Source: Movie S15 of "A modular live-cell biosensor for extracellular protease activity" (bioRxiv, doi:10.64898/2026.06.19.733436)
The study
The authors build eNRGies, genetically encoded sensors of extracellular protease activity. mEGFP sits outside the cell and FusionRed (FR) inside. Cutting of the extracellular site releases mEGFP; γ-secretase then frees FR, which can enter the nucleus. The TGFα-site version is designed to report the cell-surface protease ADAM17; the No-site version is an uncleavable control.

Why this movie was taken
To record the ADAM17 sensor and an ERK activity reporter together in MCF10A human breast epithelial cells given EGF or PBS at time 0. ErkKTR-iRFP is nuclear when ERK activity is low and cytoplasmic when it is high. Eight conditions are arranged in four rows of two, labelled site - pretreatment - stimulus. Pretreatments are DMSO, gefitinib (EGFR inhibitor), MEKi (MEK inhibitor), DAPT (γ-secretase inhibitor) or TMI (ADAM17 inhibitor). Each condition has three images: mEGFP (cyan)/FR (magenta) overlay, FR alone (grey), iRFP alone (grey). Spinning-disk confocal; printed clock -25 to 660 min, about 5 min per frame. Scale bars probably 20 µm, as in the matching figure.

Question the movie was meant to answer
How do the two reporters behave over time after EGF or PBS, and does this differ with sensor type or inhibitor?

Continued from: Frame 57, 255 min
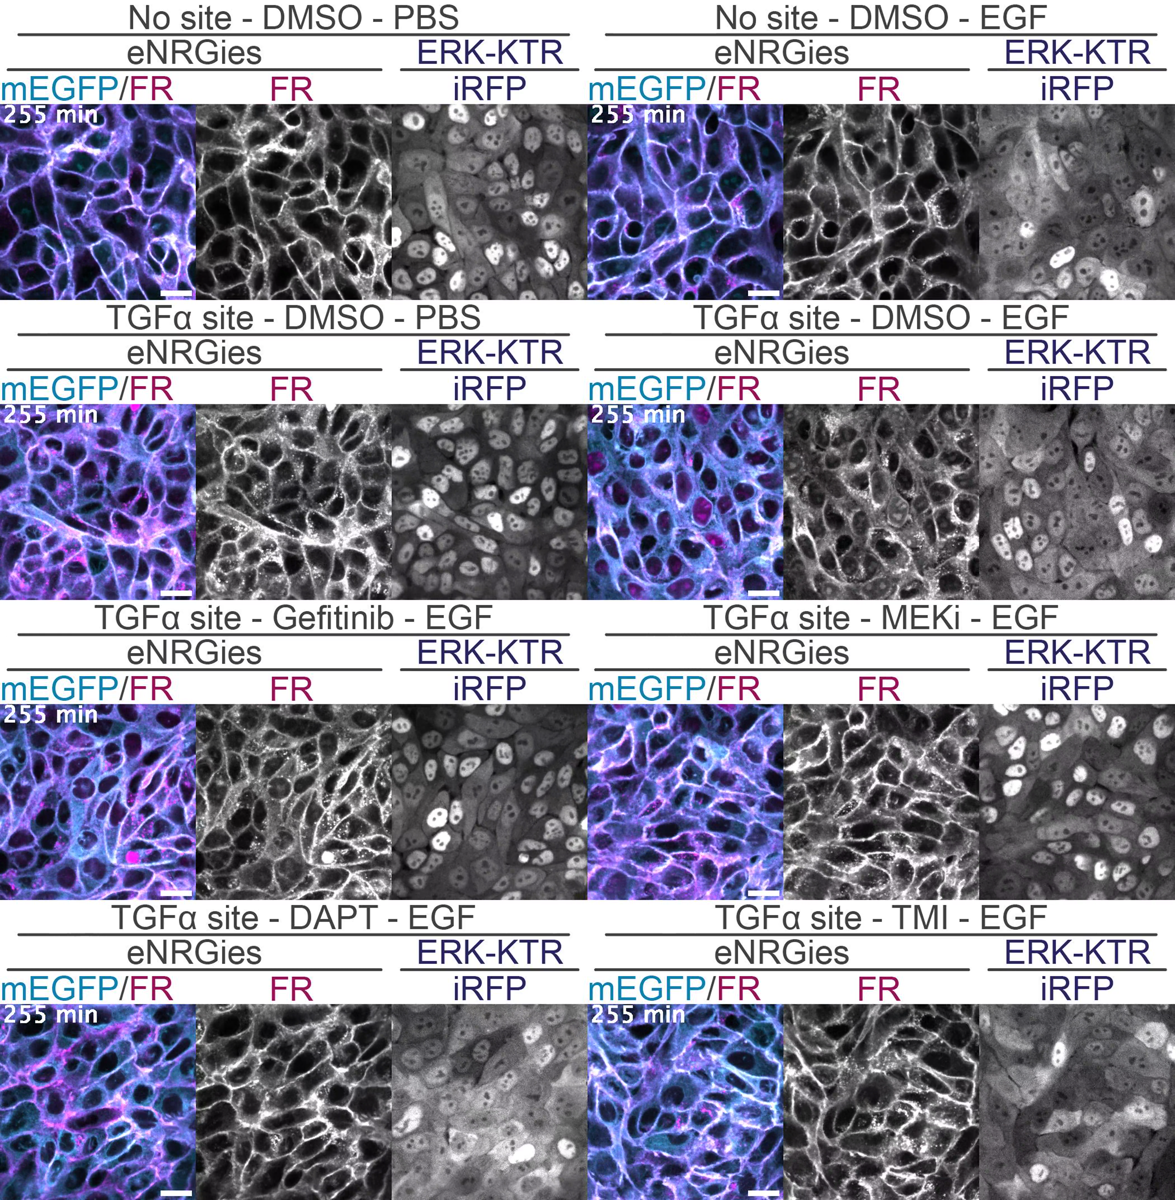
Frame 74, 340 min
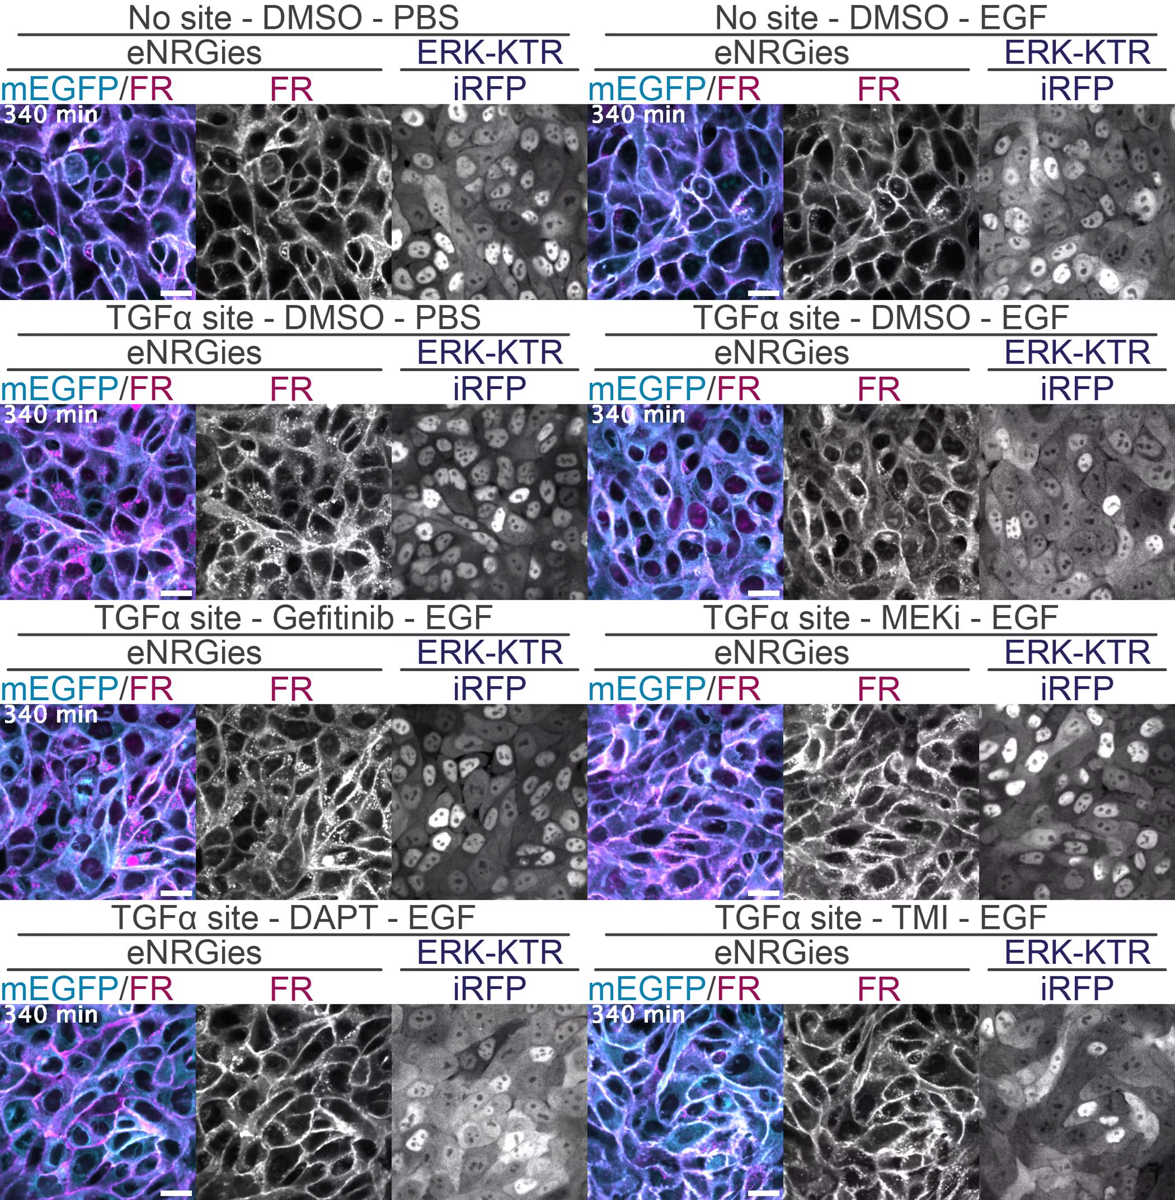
ERK activity is now out of step between cells and fields, so the late response is patchy rather than a shared rise or fall. In No-site EGF cells, about half the nuclei hold ErkKTR again by 340 min, ending much of the renewed activity seen at 255 min. TGFα-site DMSO cells given EGF tend the other way: several nuclei that were bright at 255 min fade towards their cytoplasm, leaving fewer standing out. Their nuclear FR stays weak but visible in some cells, with no new surge, so ERK activity at this stage is not enough to repeat the early burst of net FR release.

TMI cells also stay uneven, as ErkKTR refills a small cluster of neighbouring nuclei by 325-340 min while many others are depleted. These cells stretch and curve past one another, suggesting EGF-driven migration. DAPT cells remain mixed. Gefitinib, MEKi and PBS cells still keep ErkKTR largely nuclear.

The sheets are also proliferating. The TGFα-site DMSO cell seen in metaphase splits at about 260 min, and its daughters re-form nuclei that are dark in FR. One No-site PBS cell divides at about 310 min and one No-site EGF cell at about 335 min, each after a clear metaphase plate.

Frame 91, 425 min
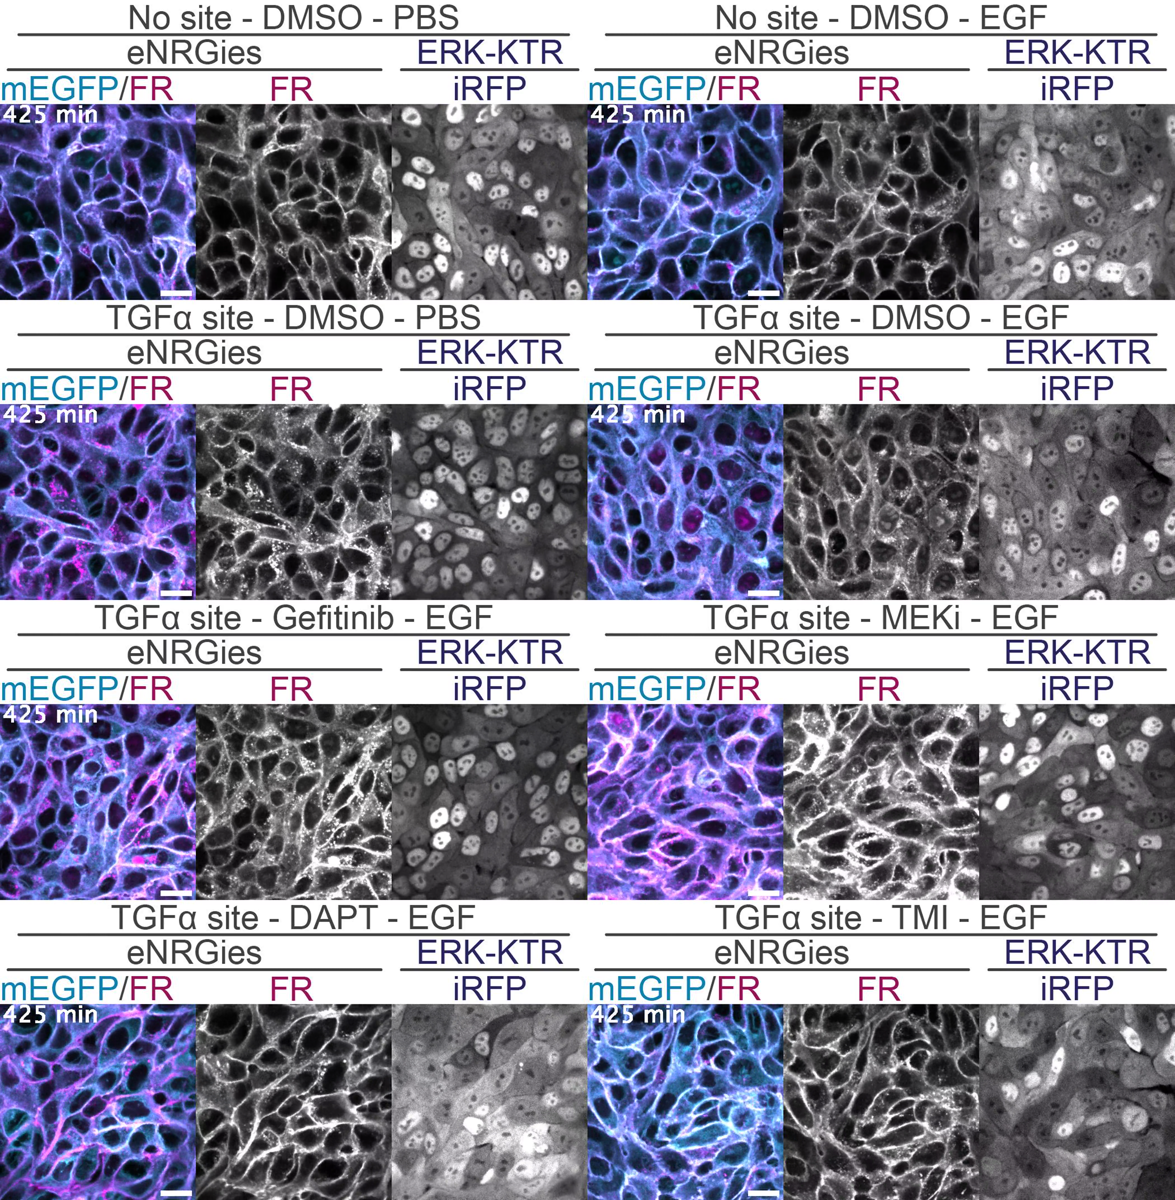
The EGF-treated sheets keep signalling in local, reversible episodes, with some cells switching ERK off as others switch it on. In TGFα-site DMSO cells, the trend seen at 340 min partly reverses: from about 385 min a group of neighbouring nuclei regains moderate ErkKTR, while others stay depleted. Most of the TMI nuclear cluster empties by 425 min, but nuclei elsewhere in that sheet refill, so ERK-low cells are no rarer overall. DAPT and No-site EGF cells have fewer bright nuclei. These swings persist under TMI and DAPT, so they probably do not require ADAM17 shedding or γ-secretase.

Sensor release is patchy too. A few TGFα-site DMSO nuclei show clearer FR from about 385 min, suggesting renewed cleavage in individual cells, though cell movement through focus could contribute. DAPT and TMI nuclei remain dark in FR.

MEKi cells gain border FR with little matching gain in mEGFP, so a build-up of newly made intact sensor cannot be the whole explanation. Gefitinib, MEKi and PBS cells keep ErkKTR mainly nuclear. The daughters of the No-site PBS division hold strongly nuclear ErkKTR. A DAPT cell divides at about 390 min and a TMI cell reaches metaphase by 420 min, so division proceeds under both inhibitors.

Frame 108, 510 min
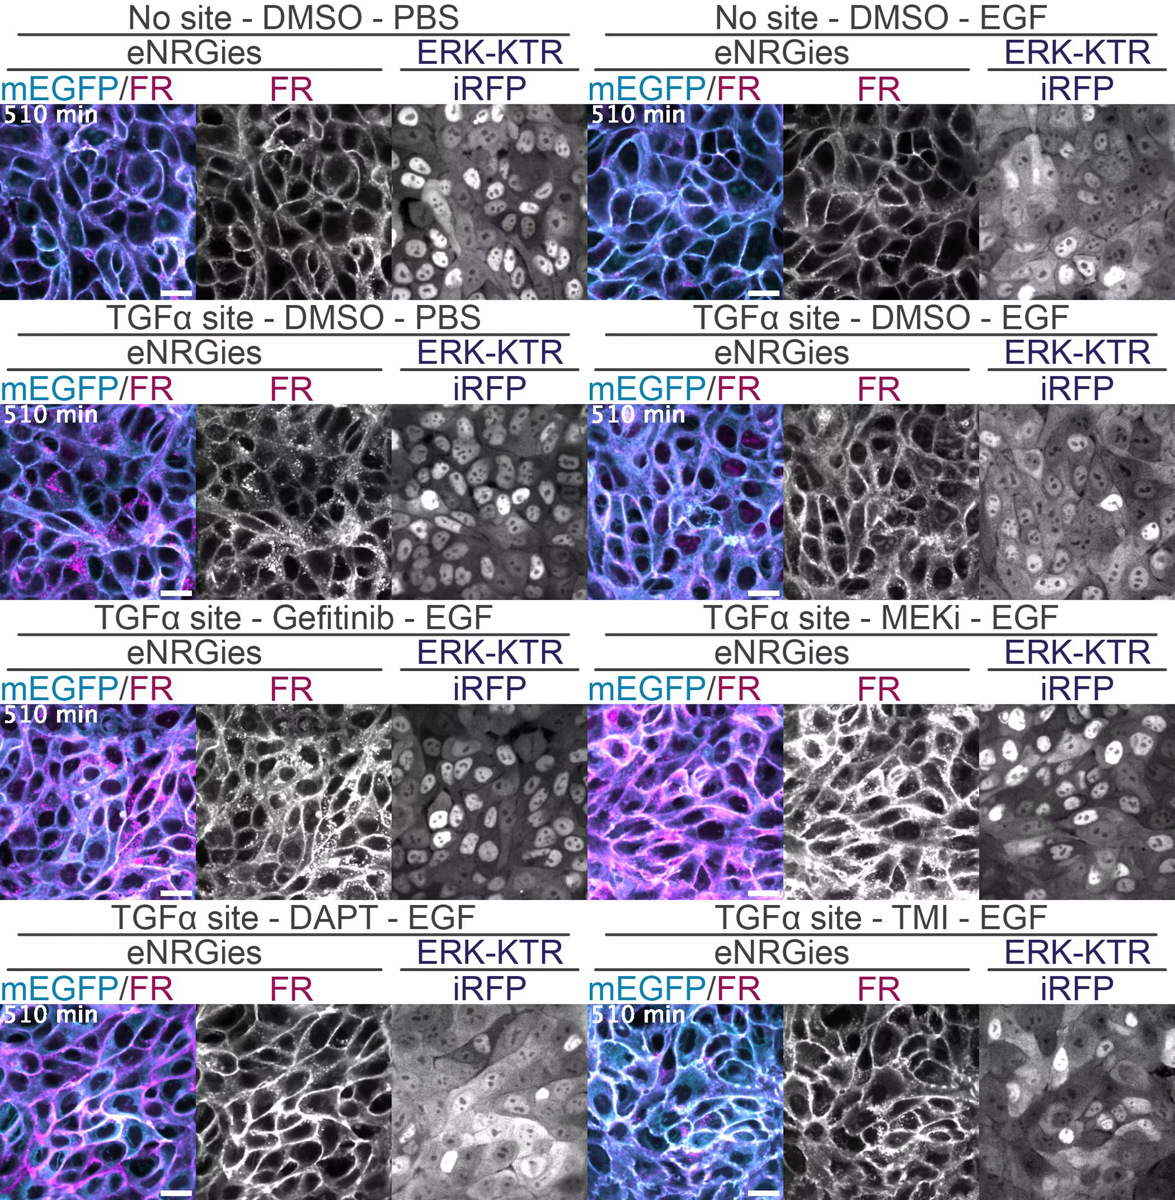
The EGF-treated sheets continue to signal out of step, and dividing cells reshape them. In TGFα-site DMSO cells, the ErkKTR recovery spreads to about 60% of nuclei near 480 min, then begins to wane, leaving about half moderately nuclear at 510 min. It is another reversible episode. DAPT cells lose bright nuclei, whereas TMI cells stay mixed as some nuclei refill and others empty, so neighbours still differ in ERK activity under both inhibitors.

Nuclear FR persists in a few TGFα-site DMSO cells without spreading to their neighbours, and border FR strengthens slightly. Cleavage probably continues in these cells but no longer outpaces sensor delivery in most others.

One FR-positive cell in this field divides. Its nuclear FR disperses at 445-450 min, as expected when the nuclear envelope breaks down. The cell then contracts away from its neighbours, opening a gap that is wide around 455-465 min, and splits at 475-480 min. Its daughters respread and the gap closes. Their new nuclei are dark in FR, so mitosis removes the signal from that lineage.

Border FR also climbs in the MEKi, gefitinib and DAPT fields. MEKi, gefitinib and PBS cells stay mainly ERK-low.

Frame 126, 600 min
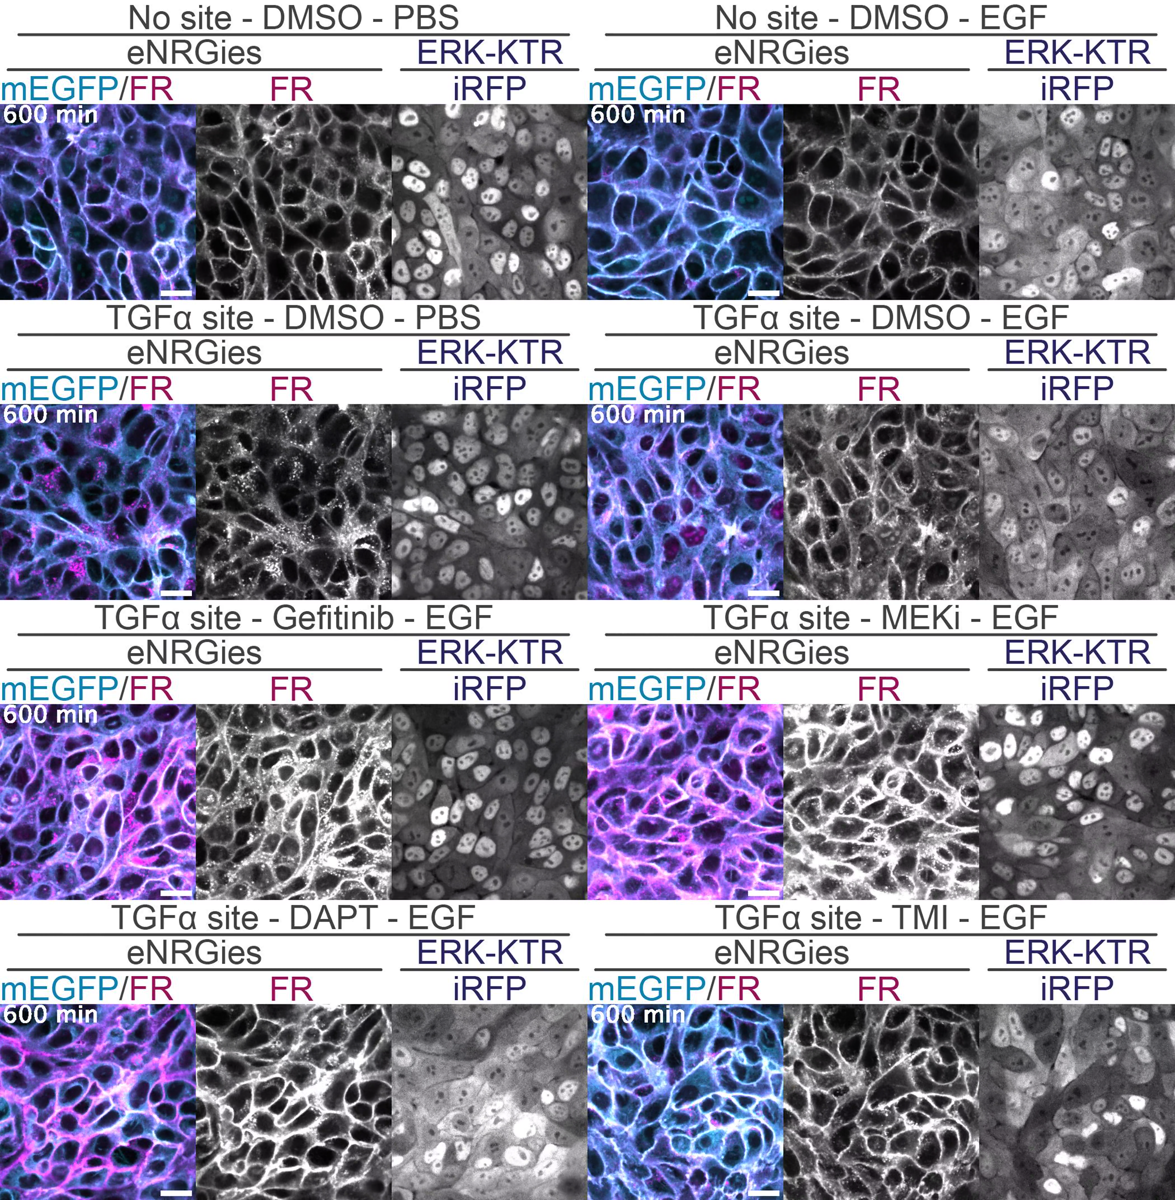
The EGF-treated cells still switch ERK on and off locally, and sensor cleavage may be picking up again in part of the TGFα-site DMSO sheet. There, several more neighbouring nuclei show faint FR by 585-600 min, beyond the few positive cells at 510 min. The rise is much weaker than the early burst, and cell movement through focus may contribute. Over the same period ErkKTR-rich nuclei in this field fall from about half to about a third. Some FR-positive cells are moderately ErkKTR-nuclear and others depleted, so nuclear FR does not track current ERK activity cell by cell. That is expected if FR records past cleavage and clears slowly.

In DAPT cells, a cluster of nuclei regains ErkKTR from about 570 min, marking a local fall in ERK activity, and border FR keeps climbing while mEGFP does not. TMI cells remain mixed; their borders gain a little of both mEGFP and FR while nuclei stay dark, probably as uncut sensor builds up.

No-site EGF cells open a narrow gap around 550-575 min, beside a cell whose nuclear outline disappears at 545 min and which then rounds with an apparent chromosome plate. Mitotic rounding therefore probably opened it. Gefitinib, MEKi and PBS cells stay mainly ERK-low.

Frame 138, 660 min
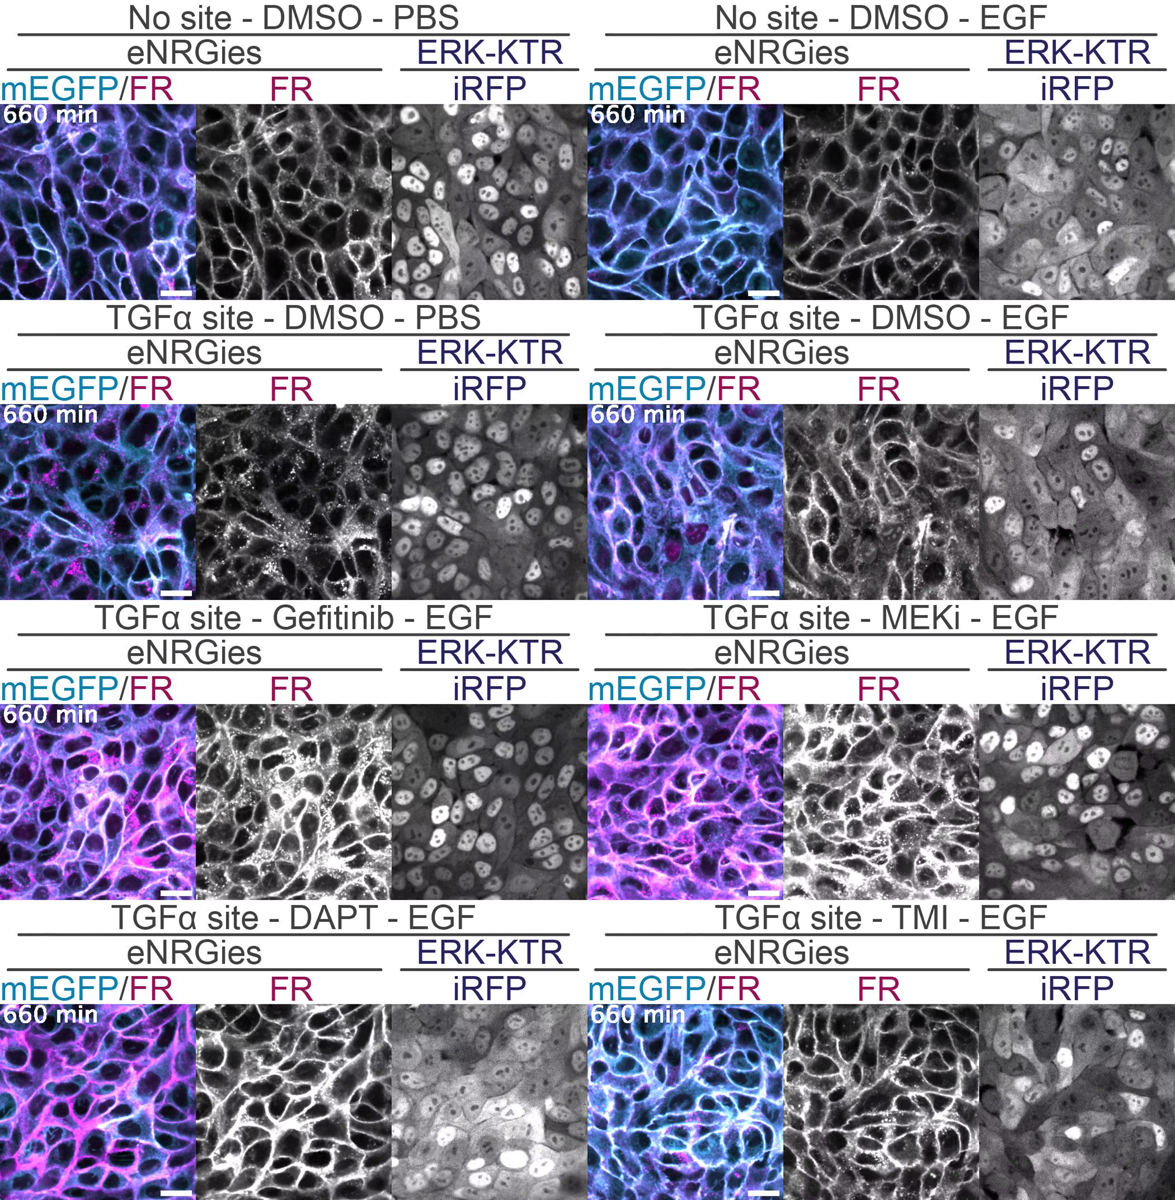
The movie ends with EGF-treated cells still signalling unevenly, and without a second sensor burst. In TGFα-site DMSO cells, the faint rise in nuclear FR seen at 585-600 min does not spread: by 660 min one nucleus still stands out clearly while most are weak or dark, though movement through focus may add to the loss. ErkKTR stands out in only about a third of these nuclei and the rest are even or depleted, so ERK activity late on does not reproduce the early net FR release. No-site EGF, DAPT and TMI cells remain mixed, with FR-dark nuclei.

Cell division continues to the end. In the TGFα-site DMSO EGF sheet, one cell loses its nuclear outline by 615 min, rounds away from its neighbours and splits at 650-655 min. The gap around it is widest near 640 min and narrows as the daughters settle. One MEKi cell divides at about 635 min, and two more round up by 645-660 min, one of them with a clear chromosome plate. The even ErkKTR in these cells reflects mitotic mixing and should not be read as MEKi escape. Other MEKi cells, like gefitinib and PBS cells, stay mainly ERK-low.

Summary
In these MCF10A sheets, EGF acts through EGFR and MEK to activate ERK, and ERK signalling then promotes cleavage of the TGFα-site sensor. Before stimulation, most nuclei hold ErkKTR, and some TGFα-site nuclei contain faint FR, suggesting basal cleavage. Within 5-10 min of EGF, ErkKTR leaves most nuclei in No-site, TGFα-site DMSO and DAPT cells; TMI cells respond later and are most uniformly active at about 145-165 min. Only TGFα-site DMSO cells then build up strong nuclear FR, from about 25-30 min to a peak near 75-90 min, while border mEGFP and FR fall. ErkKTR begins returning to nuclei around 90 min in these cells, and most of the nuclear FR rise is lost by 165 min. From about 195 min, ERK activity rises and falls locally in EGF-treated cells with active EGFR and MEK. Nuclear FR persists or faintly returns in a few TGFα-site DMSO cells, notably at 385-600 min, but never repeats the early burst. Cells divide throughout, and FR-positive cells that divide produce FR-dark daughters. Gefitinib, MEKi and PBS cells stay mainly ERK-low to 660 min.

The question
The movie answers the question clearly for the early response and only partly for the late one. ErkKTR export precedes nuclear FR, and comparing -25 with 75 min shows both responses in TGFα-site DMSO cells given EGF. The No-site cells activate ERK without FR release, so release needs the cleavage site. Gefitinib and MEKi block both early responses; DAPT and TMI block nuclear FR but not ERK activation, although TMI delays it. PBS produces neither response. Late ERK activity is patchy, and at 255, 510 and 660 min it does not match nuclear FR cell by cell. Mitosis contributes, because it spreads ErkKTR through the cell and removes nuclear FR. One small field per condition, variable expression, cell movement and no full tracking limit conclusions about timing and frequency.

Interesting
1. Later ERK activity brings no second FR burst. The cleavage machinery may become desensitized, or ADAM17 or its regulators may be depleted; division also erases FR in some cells. The mismatch is clear; its cause is unknown. Repeating EGF late, while measuring surface ADAM17 and single-cell FR, would test this.

2. Border signal shifts from mEGFP toward FR in all four inhibitor fields and in TGFα-site PBS cells, already by 75 min. It later continues under DAPT, MEKi and gefitinib but not TMI, where both signals grow. Under DAPT, mEGFP falls while FR rises, which fits cut, FR-bearing stubs that γ-secretase cannot clear. The other fields need another cause: if FR matures more slowly than mEGFP, longer-lived sensor would also shift toward FR, as in tandem timers (PMC4725204). No-site EGF cells drift the opposite way without cleavage, so turnover or expression matters. Confidence is low to moderate. Blotting for full-length sensor and stubs, including DAPT plus TMI, and measuring sensor turnover would separate these.

3. TMI cells export ErkKTR only partly at first, then almost uniformly at 145-165 min, and become mixed after about 180 min. ADAM17 may support rapid onset and feedback, but off-target effects or field differences are possible. Confidence is low to moderate. ADAM17 knockout, a second inhibitor and tracked replicates would test this.

